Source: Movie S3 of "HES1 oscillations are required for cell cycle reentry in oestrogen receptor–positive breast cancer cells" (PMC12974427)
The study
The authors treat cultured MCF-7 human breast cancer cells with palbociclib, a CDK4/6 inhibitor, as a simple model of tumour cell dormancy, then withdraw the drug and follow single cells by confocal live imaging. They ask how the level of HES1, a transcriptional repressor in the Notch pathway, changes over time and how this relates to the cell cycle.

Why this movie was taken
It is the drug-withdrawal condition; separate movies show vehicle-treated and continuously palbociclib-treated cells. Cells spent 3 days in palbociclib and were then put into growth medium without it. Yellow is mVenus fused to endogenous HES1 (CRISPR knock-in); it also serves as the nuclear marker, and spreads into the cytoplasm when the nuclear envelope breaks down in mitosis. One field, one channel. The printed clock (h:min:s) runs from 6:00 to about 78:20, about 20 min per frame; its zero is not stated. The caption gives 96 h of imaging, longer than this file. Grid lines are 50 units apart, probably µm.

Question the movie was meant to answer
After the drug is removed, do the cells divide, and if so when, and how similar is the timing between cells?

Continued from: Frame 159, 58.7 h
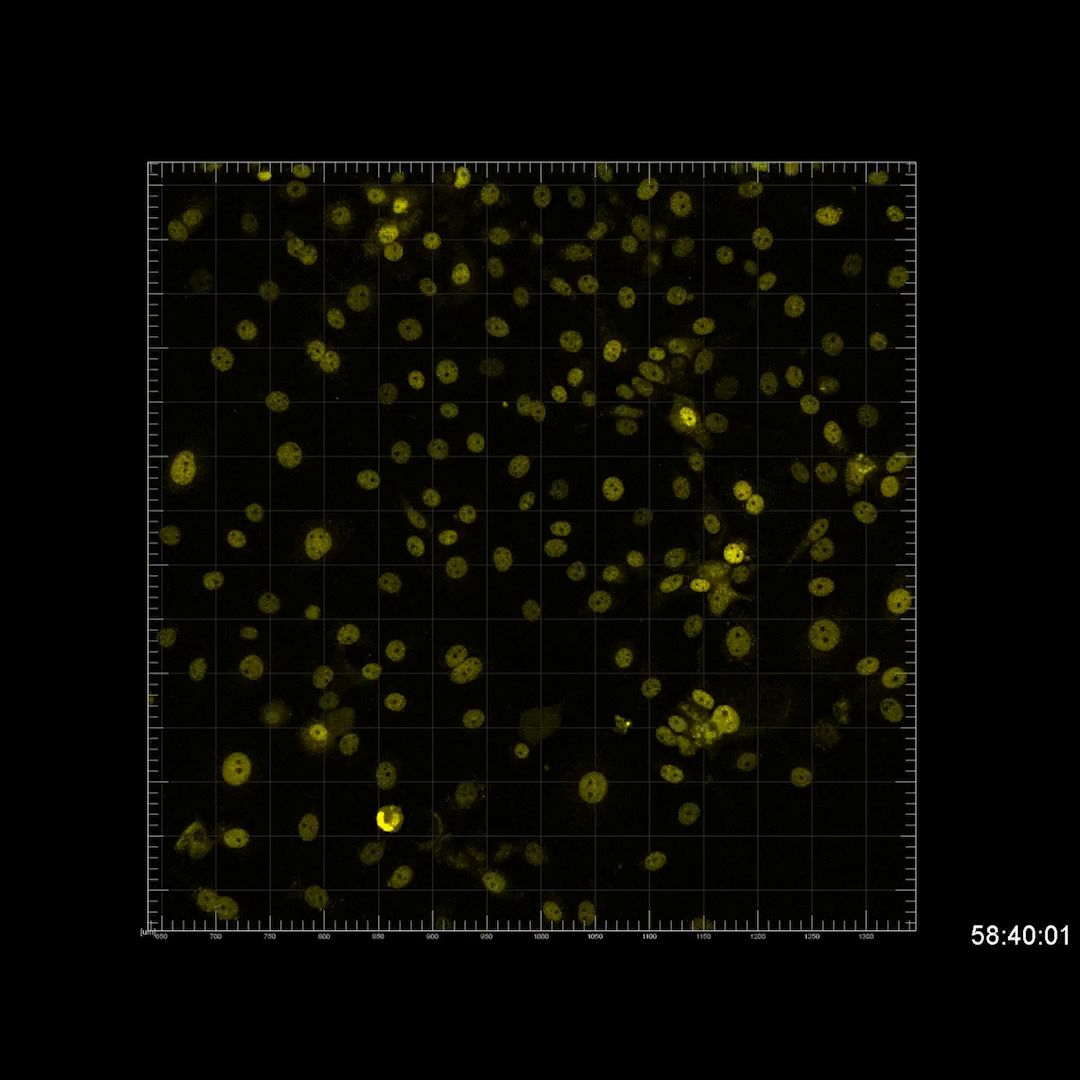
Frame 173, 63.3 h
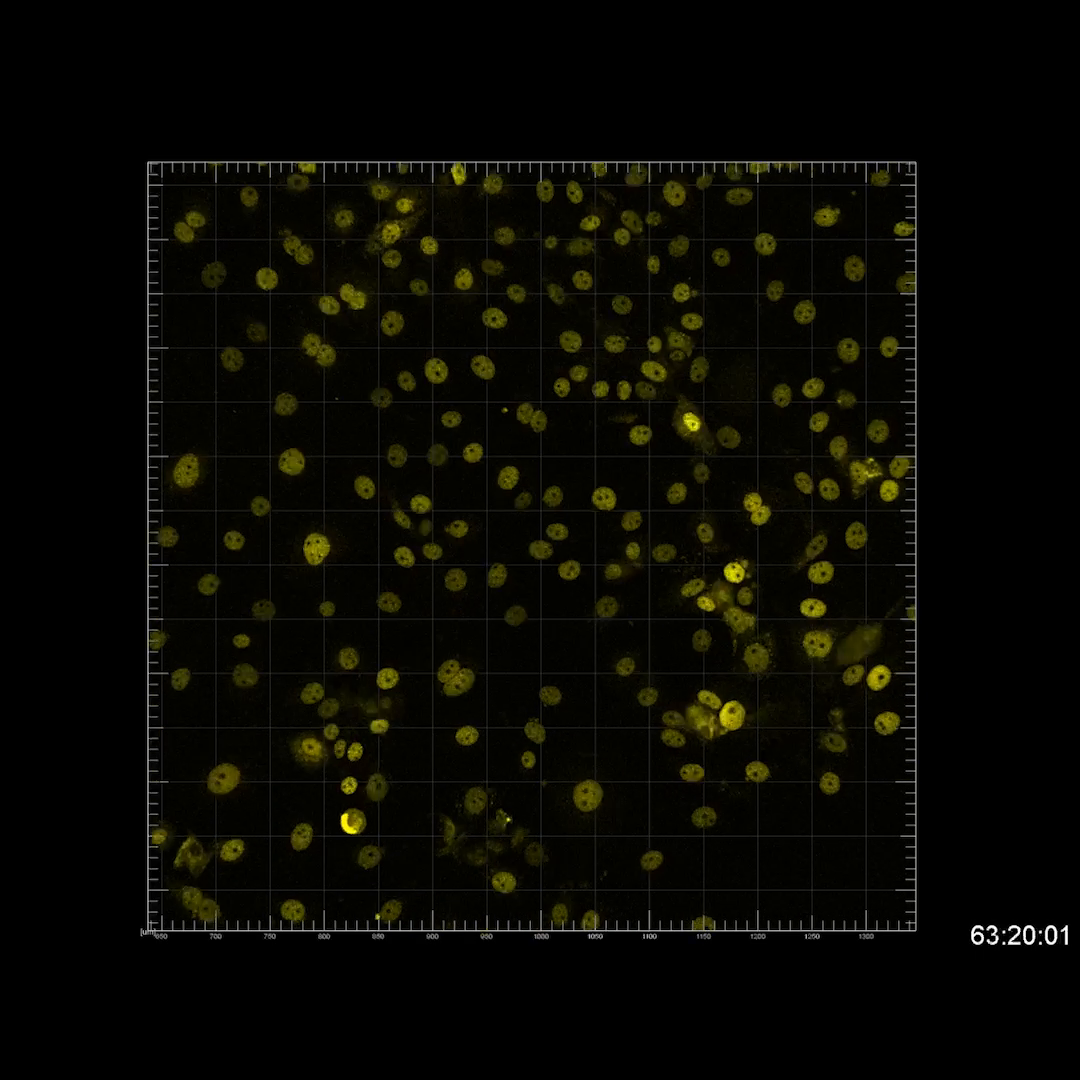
Out-of-step cycling continues with at least three divisions, and one family shows that the HES1 pulse after mitosis is not obligatory. The diffuse lower-central cell, now confirmed as mitotic, splits by 59:20, and its two small nuclei re-form by 60:20. Three hours later they have regained only modest HES1, without the bright peak seen at about two hours in other pairs. Their mother was also pale, so low HES1 may run in this lineage. In the upper left, another cell is diffuse at 60:20-61:40 and leaves a small, brighter pair by 63:20. The lower-left cluster also gains small, bright nuclei, after at least one more cell spreads its HES1 around 61:00.

At the right edge, a large HES1-rich nucleus gives way to diffuse signal by 61:40, which persists to 63:20 without daughters. Such a long episode suggests delayed mitosis, perhaps from trouble aligning chromosomes, though nuclear rupture is possible. Several oversized nuclei remain undivided.

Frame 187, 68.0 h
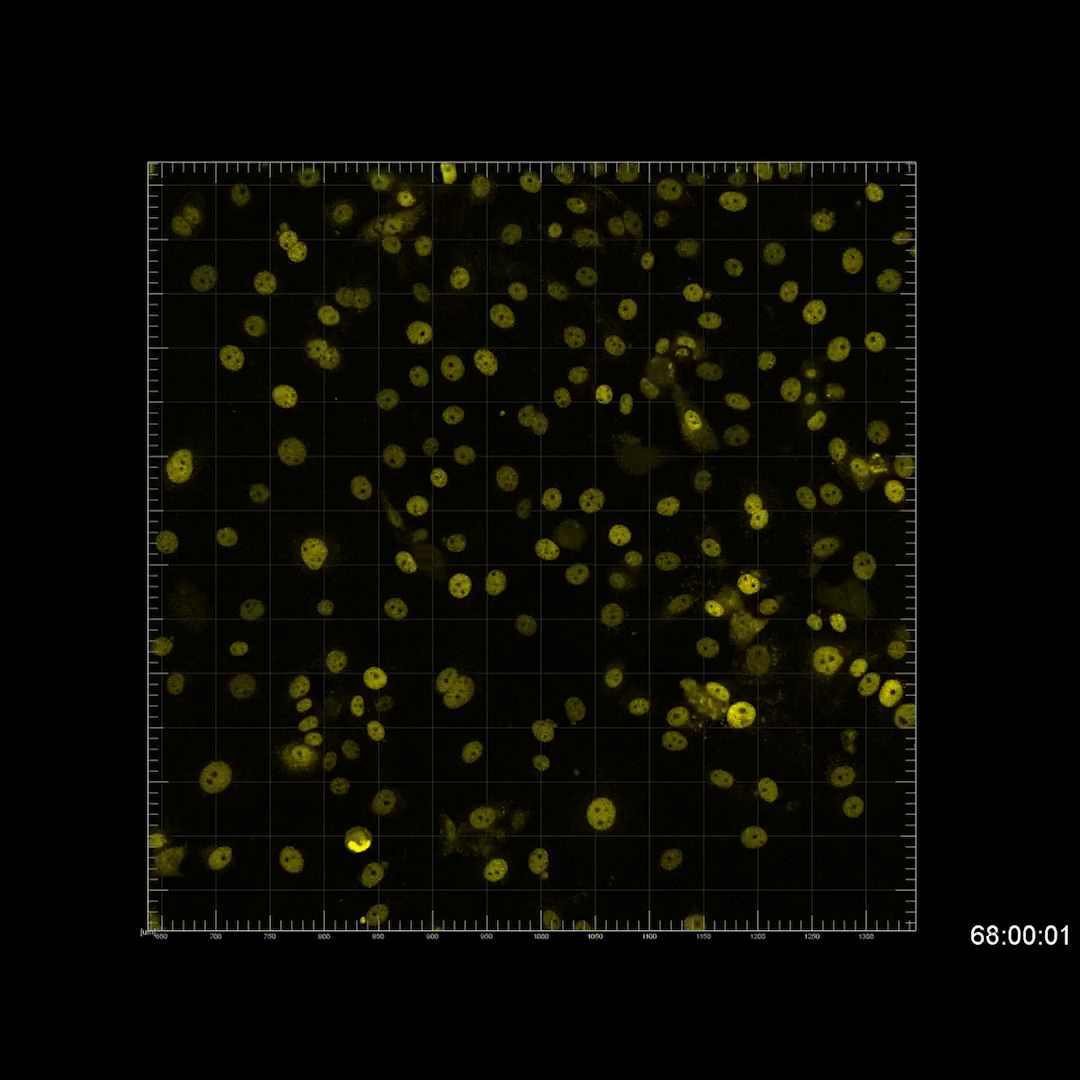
Division picks up again, still out of step. The long-diffuse cell at the right edge was in delayed mitosis, not nuclear rupture: it separates into two bodies at 64:00 and two small nuclei have formed by 65:00. Just above, one of two neighbouring cells spreads its HES1 at 65:40, shows a faint pair at 66:20 and clear small nuclei by 67:20. Its neighbour goes diffuse by 67:20, perhaps a sister with a similar cycle length. Toward the upper right, another diffuse cell at 67:20 gives a small pair by 68:00, when at least four further diffuse bodies are scattered across the field. This may be a weakly synchronised later round, since chance clustering is possible.

The upper-left daughters complete a brief HES1 pulse: both peak near 64:00, some two hours after mitosis, then fade to below many neighbours by 68:00. The hazy cell's bright nucleus also dims after 65:00 without dividing, so HES1 falls during interphase too.

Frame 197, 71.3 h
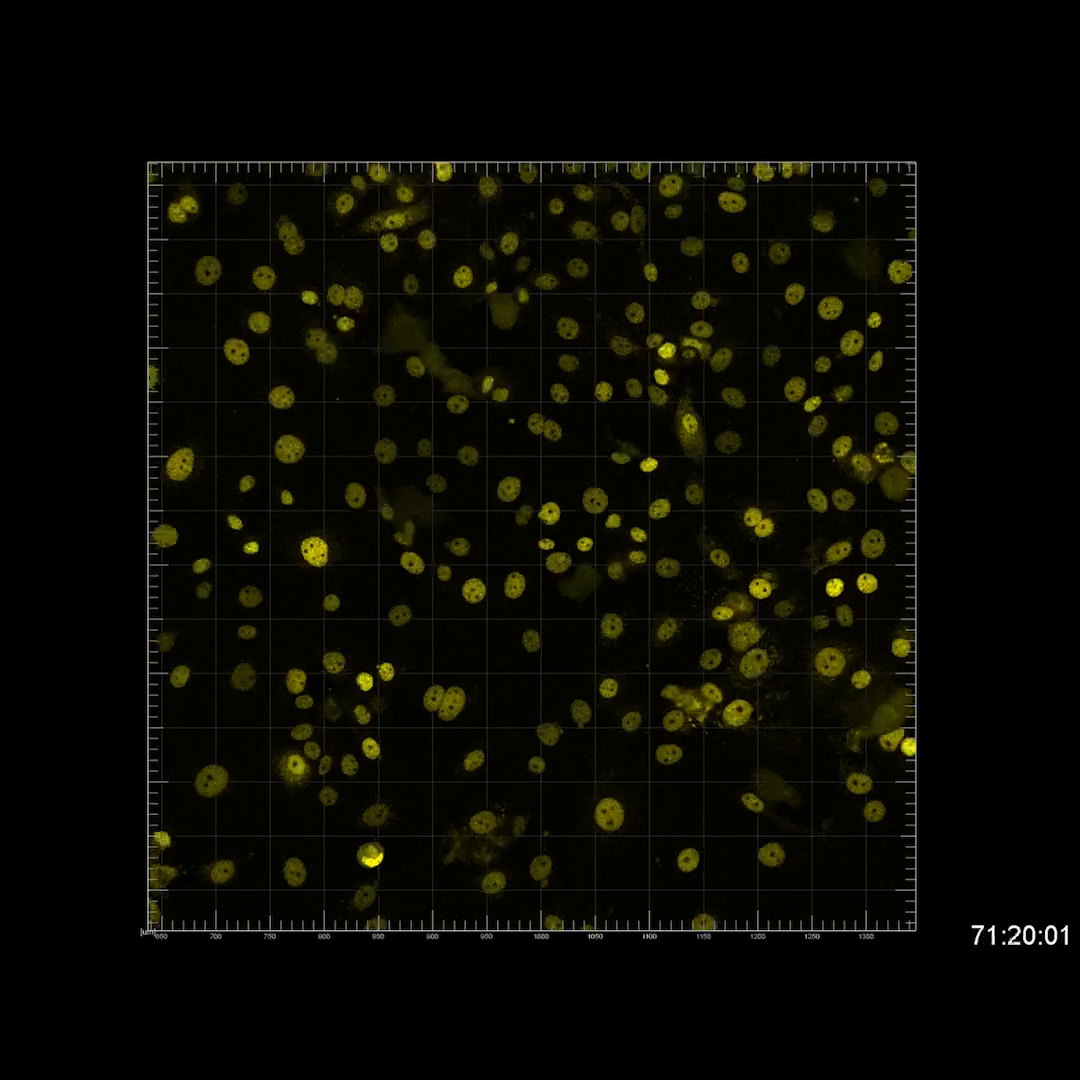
Divisions become denser than at any time since the lull around 32 h, which supports a loosely aligned later round, perhaps a second or third division for many cells. The diffuse cell at the right side, carried over from 68:00, shows a faint pair by 68:40. One daughter is bright by 70:20 and the other by 70:40-71:20, so they repeat the roughly two-hour delayed HES1 pulse with one sister slightly ahead. Right of centre, two neighbouring families divide about 1.5 h apart, leaving small nuclei by 69:00 and 70:40. At the left side, at least two cells go diffuse around 69:00 and leave small pairs, one already bright by 71:20.

Mitotic entry continues: a HES1-rich nucleus at the right edge becomes diffuse between 69:40 and 70:20, so high HES1 shortly beforehand does not bar mitosis. Several other diffuse bodies remain at 71:20.

HES1 also changes without division: the large left-side nucleus brightens by 70:20, while the former crescent nucleus dims.

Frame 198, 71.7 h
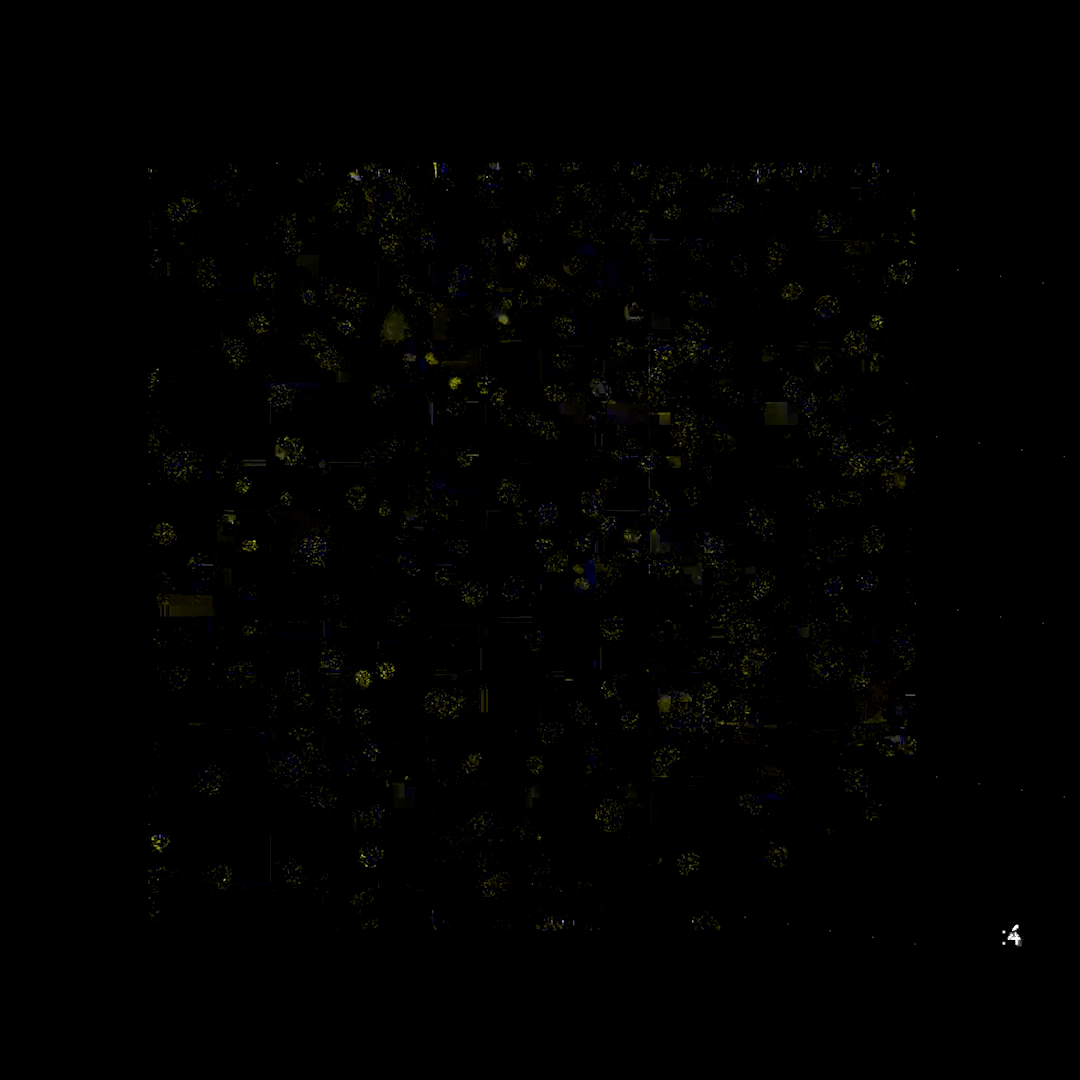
The cells' HES1 levels cannot be read at this time point, because the frame is a decoding failure that keeps only fragments of change from the frame before. The near-total darkness is therefore not HES1 loss. A real collapse in every cell within 20 minutes would need synchronous degradation across a population that has been pulsing out of step, and the grid disappears along with the nuclei. Speckled remnants still mark most nuclei close to where they lay at 71:20, so the layer is probably still attached, with no sign of mass detachment or death.

One tentative hint concerns the elongated diffuse body in the upper left-centre, probably a cell in mitosis: two small compact spots now lie along it, which could be daughter nuclei re-forming. I would not count this as a division until an intact frame shows a pair there. The denser later round of divisions described at 71.3 h is neither supported nor weakened.

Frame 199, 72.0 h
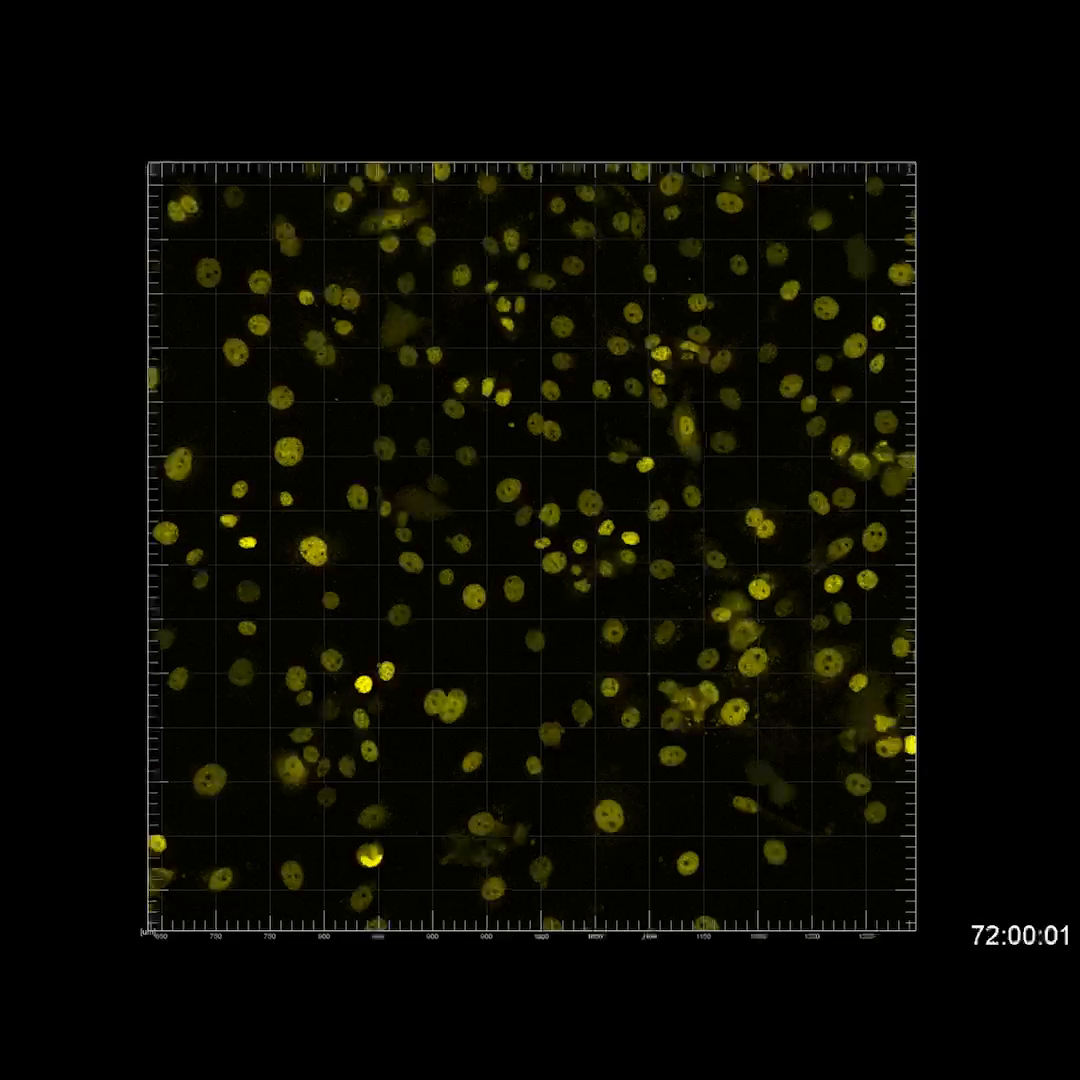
The cells' HES1 is readable again and at ordinary levels at 72:00, so the darkness at 71:40 was indeed a decoding failure. Nuclei lie close to where their remnants did, the layer is intact, and neighbours still differ severalfold in HES1, as expected for a population out of step.

The later round of divisions continues. Several cells still have HES1 spread through large, dim bodies: in the upper left-centre, in the middle of the field, and at the upper right and right edge. In the lower right, two faint adjacent bodies are probably one cell separating into daughters. The upper left-centre cell shows no convincing pair inside its diffuse signal, so the two spots I tentatively read as daughter nuclei were probably separate small nuclei beside it.

In the lower left, two small neighbouring nuclei, perhaps sisters, are strongly HES1-positive, one more than the other. This resembles the unequal pulse after mitosis, but one frame cannot show whether they are rising or falling. Large nuclei persist, and size alone cannot show whether they are arrested or cycling slowly.

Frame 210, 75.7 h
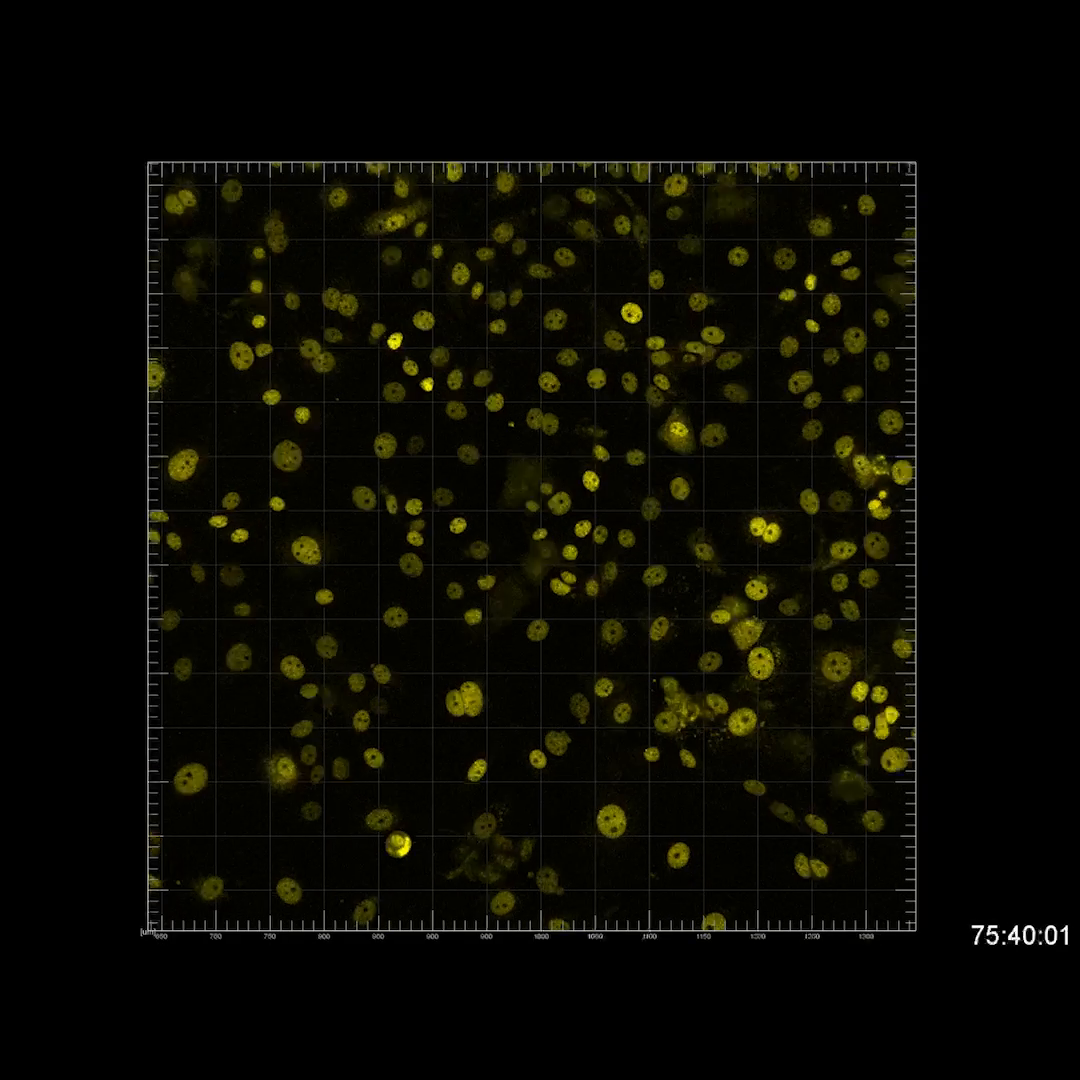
The late round of divisions continues, with several families completing mitosis. In the lower central area, an interphase cell at 72:40 has spread its HES1 by 73:20, stays diffuse through 74:20 and has two small nuclei by 75:00, so envelope breakdown to re-forming daughters takes roughly 1.5 h. Left of the crowded centre, another is diffuse at 74:00 and leaves a pair by 75:00; its neighbour is diffuse at 75:40, perhaps a sister lagging by over an hour. At the upper left, diffuse cells cluster at 74:00-74:20 and small nuclei follow. The two faint lower-right bodies were indeed separating daughters, and a cell below them also leaves a pair.

HES1 falls in the bright lower-left pair by about 74:00, so 72:00 caught the end of a pulse. It also drops in a large left-side nucleus and rises in an upper-central one by 75:00, neither dividing. A diffuse body in the crowded centre still lacks daughters at 75:40, and may be delayed. The large touching pair of nuclei remains undivided.

